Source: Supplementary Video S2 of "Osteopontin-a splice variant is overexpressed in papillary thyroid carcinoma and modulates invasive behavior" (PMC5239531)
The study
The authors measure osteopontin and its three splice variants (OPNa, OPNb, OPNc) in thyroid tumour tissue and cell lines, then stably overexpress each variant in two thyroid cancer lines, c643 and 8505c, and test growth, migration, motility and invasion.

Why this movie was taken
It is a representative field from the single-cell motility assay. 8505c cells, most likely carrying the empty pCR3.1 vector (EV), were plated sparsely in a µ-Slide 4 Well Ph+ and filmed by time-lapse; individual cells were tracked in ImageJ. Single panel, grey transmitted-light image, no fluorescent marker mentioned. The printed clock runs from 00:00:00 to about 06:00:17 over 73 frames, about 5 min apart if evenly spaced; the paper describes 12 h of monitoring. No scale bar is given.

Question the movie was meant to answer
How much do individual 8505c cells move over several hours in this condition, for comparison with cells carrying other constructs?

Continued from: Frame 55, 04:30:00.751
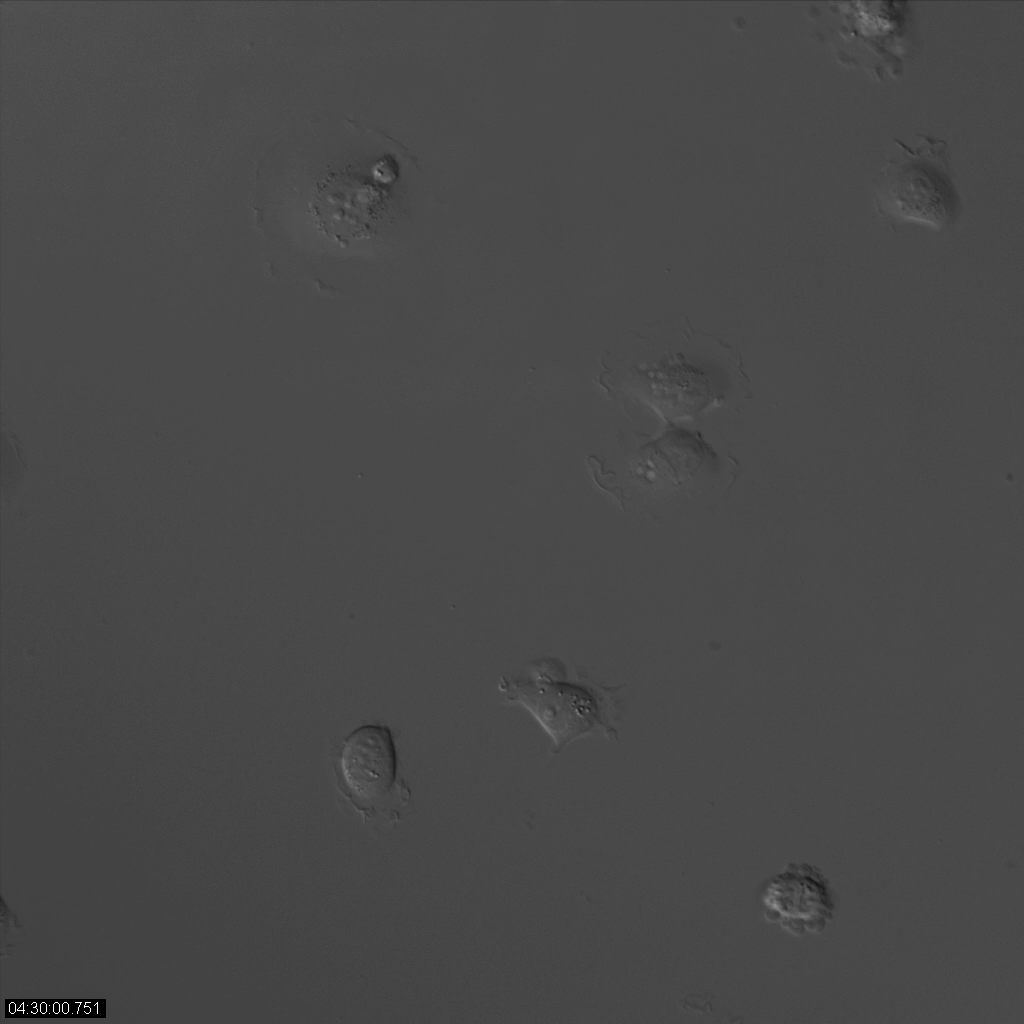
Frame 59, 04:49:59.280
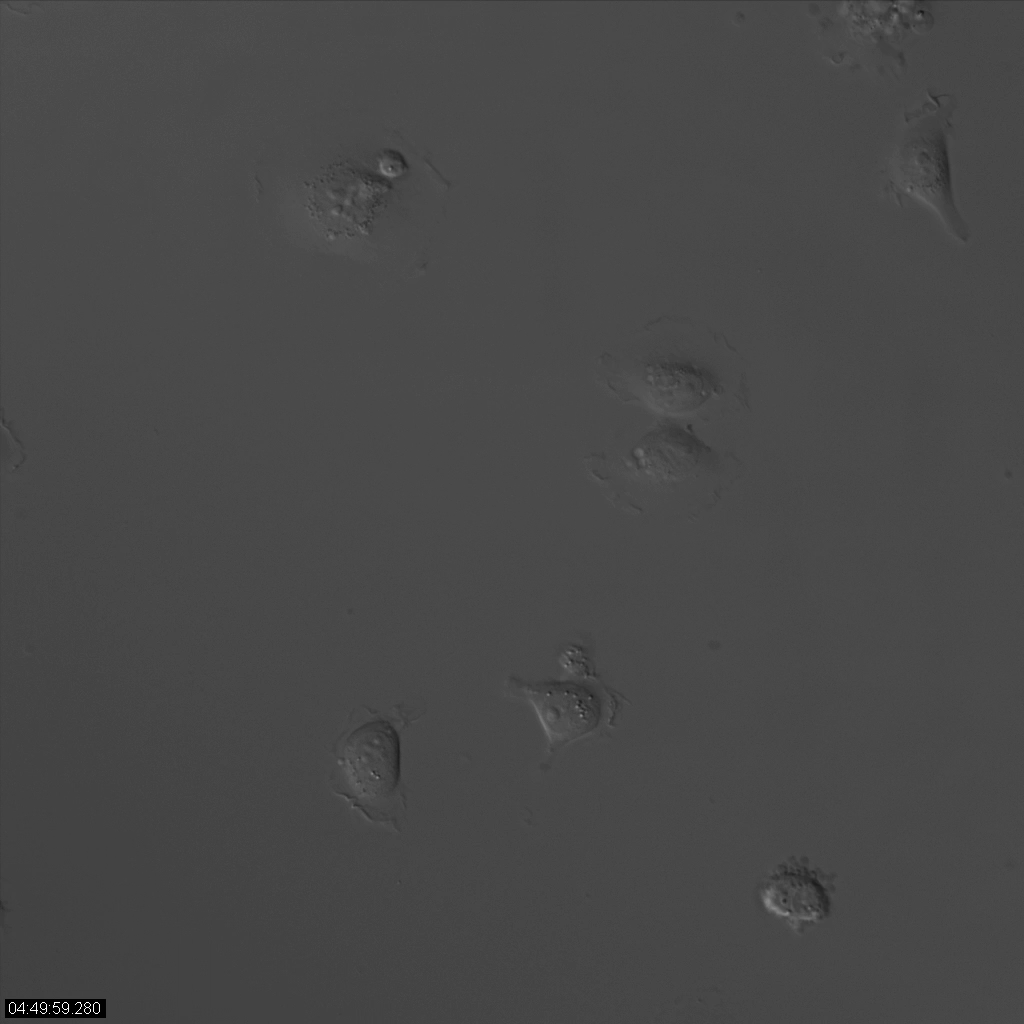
The corner leader has rebuilt its polarity in the opposite direction, supporting the reversal I left open. Its former rear kept ruffling while the body stretched and advanced a fraction of a body length back toward the group. The new tail began as a small protrusion from the old front by about 280 minutes, then tapered into a smooth process by 290. Probably myosin contractility settled at that end while actin assembly stayed at the ruffled one; attraction by neighbours is possible but untested. The blebbing neighbour keeps spreading a ruffled margin, so its blebbing looks survivable.

The daughters' narrow waist relaxed by about 285 minutes, and the upper one's concave lower edge rounded. Their connection has probably loosened, though a fine bridge or contact could remain.

The granular body came away from the right central cell again by 280 minutes, leaving a gap spanned only by a pale bleb, then touched down once more, while the cell's anchored corners held. The small body stays with the uppermost cell, suggesting adhesion. The lowest cell still blebs in place, its protrusions now smaller, without fragmenting.

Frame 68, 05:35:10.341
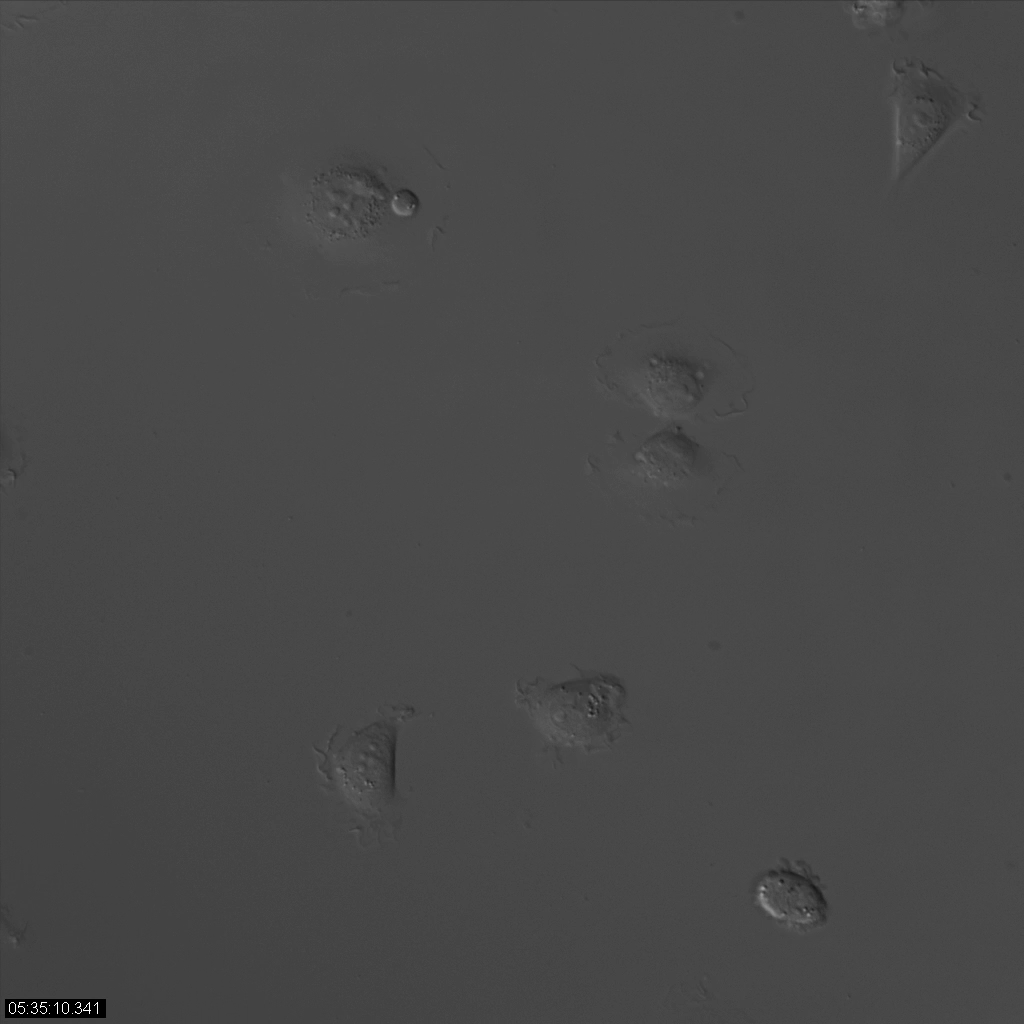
The corner leader is still heading back toward its group, which strengthens the reversal: its body moved roughly half a body length. It also exchanged tails. Until about 310 minutes it had two trailing points; by 320 the older tail had been withdrawn and the newer point had become the only rear. That tail stretched, then shortened sharply between 330 and 335 as the ruffled front fanned into a triangle, probably because rear adhesions yielded to myosin tension. This time polarity survived release. The blebbing neighbour flattened, with a visible nucleus, fewer blebs and a straight edge by 310 to 315 minutes, so it was not dying; it then moved largely out of view, and the leader has not caught it.

The granular body shifted round to the right central cell's right side by about 295 minutes and flattened there. The cell lost its lower anchor by 300 and the other by 310, rounded, and respread in place. Its left neighbour ruffles opposite a straight edge, probably an actomyosin cable strung between anchored ends.

The daughters extend lamellae mainly away from each other, but the upper one tapers toward its sister again, so a tether or renewed contact remains possible. The tiny dark body has moved from the lower daughter's flank to its tip between them. Having lain off the waist earlier, it is more likely a midbody remnant left on that cell, or debris, than a bridge. The lowest cell has fewer, mostly one-sided protrusions and remains intact.

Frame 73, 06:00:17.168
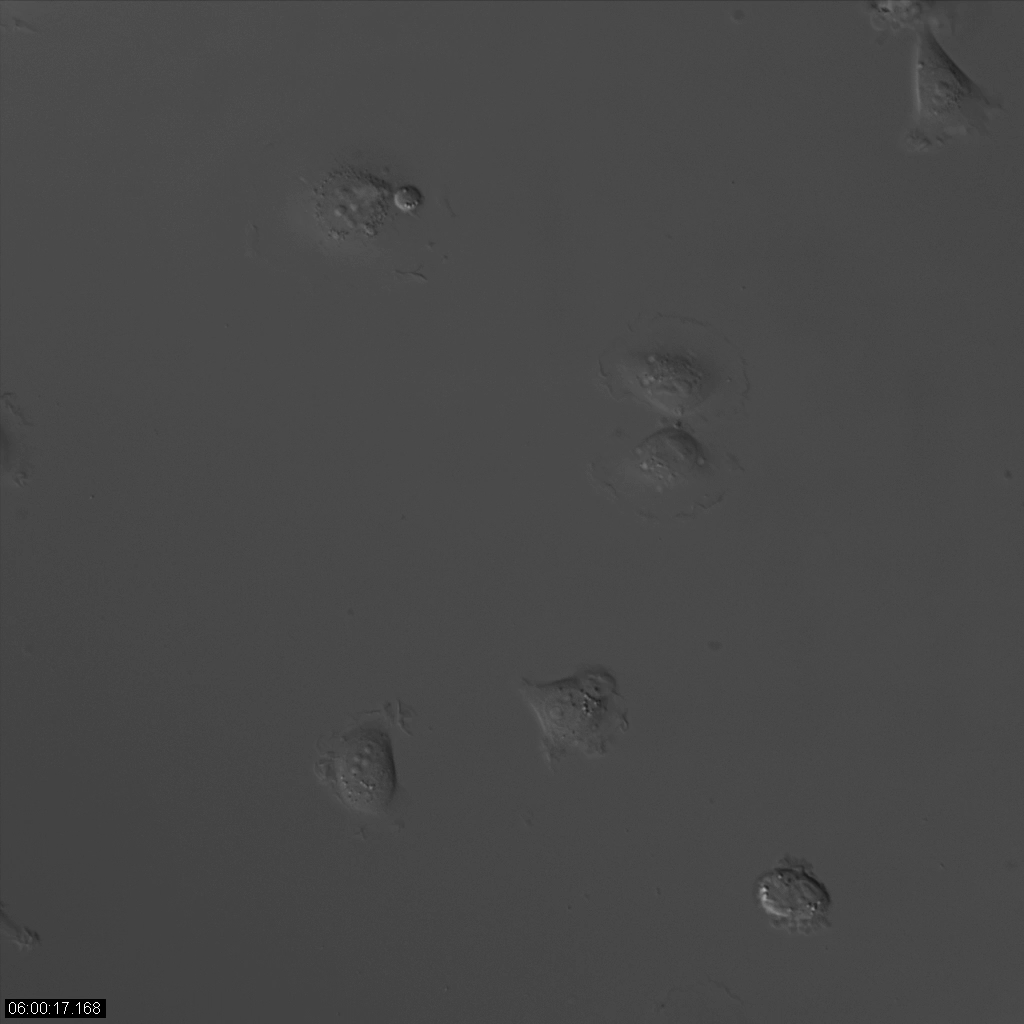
The corner leader has met a neighbour at the edge of view, probably the blebbing one, and switched polarity a second time. Its ruffled front reached that cell by about 340 to 345 minutes while its tail stretched out behind. By 350 the tail had let go, ruffles had moved to that end, and the old front had narrowed to a smooth point on the neighbour. This resembles contact inhibition of locomotion, in which contact suppresses Rac and raises contractility locally; but tail release preceded its first reversal too, so contact may not be the cause. It has not yet crawled away.

The tiny body stays at the lower daughter's tip, facing the point where the upper one tapers; that suits a midbody remnant kept by one daughter, but does not show that a bridge survives. The left central cell's straight edge bowed outward by 345, so its tension probably eased. The granular body remains spread against the right central cell. The lowest cell still blebs without fragmenting after six hours, making early death less likely.

Over six hours, then, the isolated cells remodelled without much travel, while the cells that crawled were in or just out of the corner group; the leader's reversals make its path far longer than its net displacement.

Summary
These thyroid cancer cells crawl when actin-driven protrusion at one end is coupled to adhesion and myosin-driven release at the other. The isolated cells kept ruffling without holding that polarity. The uppermost cell stayed broadly spread and nearly fixed for six hours. The right central cell contracted and respread in place (about 120–130 and 310–320 minutes). A small granular body docked on it by 25–30 minutes, lifted off and resettled repeatedly (about 165, 240 and 280 minutes), then flattened against its side. The lowest cell blebbed from the first frame to the last without fragmenting.

One cell rounded for mitosis by 20 minutes, entered anaphase by 50 and had respread as two daughters by 95. They drew apart; whether a fine bridge remains is unresolved.

Travel came from the corner group. One member crawled around its neighbour in the first 35 minutes, then about two body widths between 45 and 70 minutes, and left view. A second, the leader, left the group from about 95–140 minutes, lost its tail at about 255, reversed, touched a neighbour at about 340–345 and switched polarity again by 350. Its tail releases fit myosin tension overcoming rear adhesion, although the movie labels neither myosin nor adhesions. A coarsely granular neighbour blebbed abruptly at 210–220 minutes but later respread.

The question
The movie answers this partly. Over six hours the isolated cells had net shifts of about a quarter to two-thirds of their own diameter (compare 00:00:00 with 06:00:17), so baseline motility here looks low. The corner cells differ: one covered about two body widths in 25 minutes, and the leader moved more than two body widths out and about one and a half back. Its body at 06:00 lies almost where it was at 03:04, so path length and net displacement tell different stories. Dividing and blebbing cells would lower or distort an average.

With no scale bar, I cannot give speeds. A handful of cells, some entering or leaving view, over half the stated 12 hours and with uncertain construct identity, cannot show any effect of osteopontin.

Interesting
1. The leader's polarity flipped around tail release twice (about 255–270 and 345–350 minutes), but survived a sharp tail shortening at 330–335. Rear tension may help set polarity, with contact contributing the second time. The flips are clear; the cause is a guess. Severing tails by laser, with and without neighbours, while imaging Rac and RhoA sensors would separate the two.

2. A granule-packed body about half as wide as a rounded cell, with blebs of its own, docked on the right central cell and repeatedly came loose. I am confident that it is not cytoplasm extruded by that cell, because it was separate at the start and again at 165 and 280 minutes; following it while it lies flattened is less certain. It could be an anucleate fragment, a small dying cell or a living one. A nuclear dye, a caspase reporter and two-colour membrane labels would tell.

3. A tiny body lay near the daughters' cleft for hours, riding the lower daughter's flank and then its tip. When a taut waist joined the daughters (about 265–275 minutes) the body sat beside it, so a midbody remnant kept by one daughter is likelier than an intact bridge; midbodies are commonly inherited by one daughter [PMC7994562]. Confidence is low, since debris would look the same. Live tubulin and CHMP4B imaging would time abscission; photobleaching cytoplasmic GFP in one daughter would test continuity.

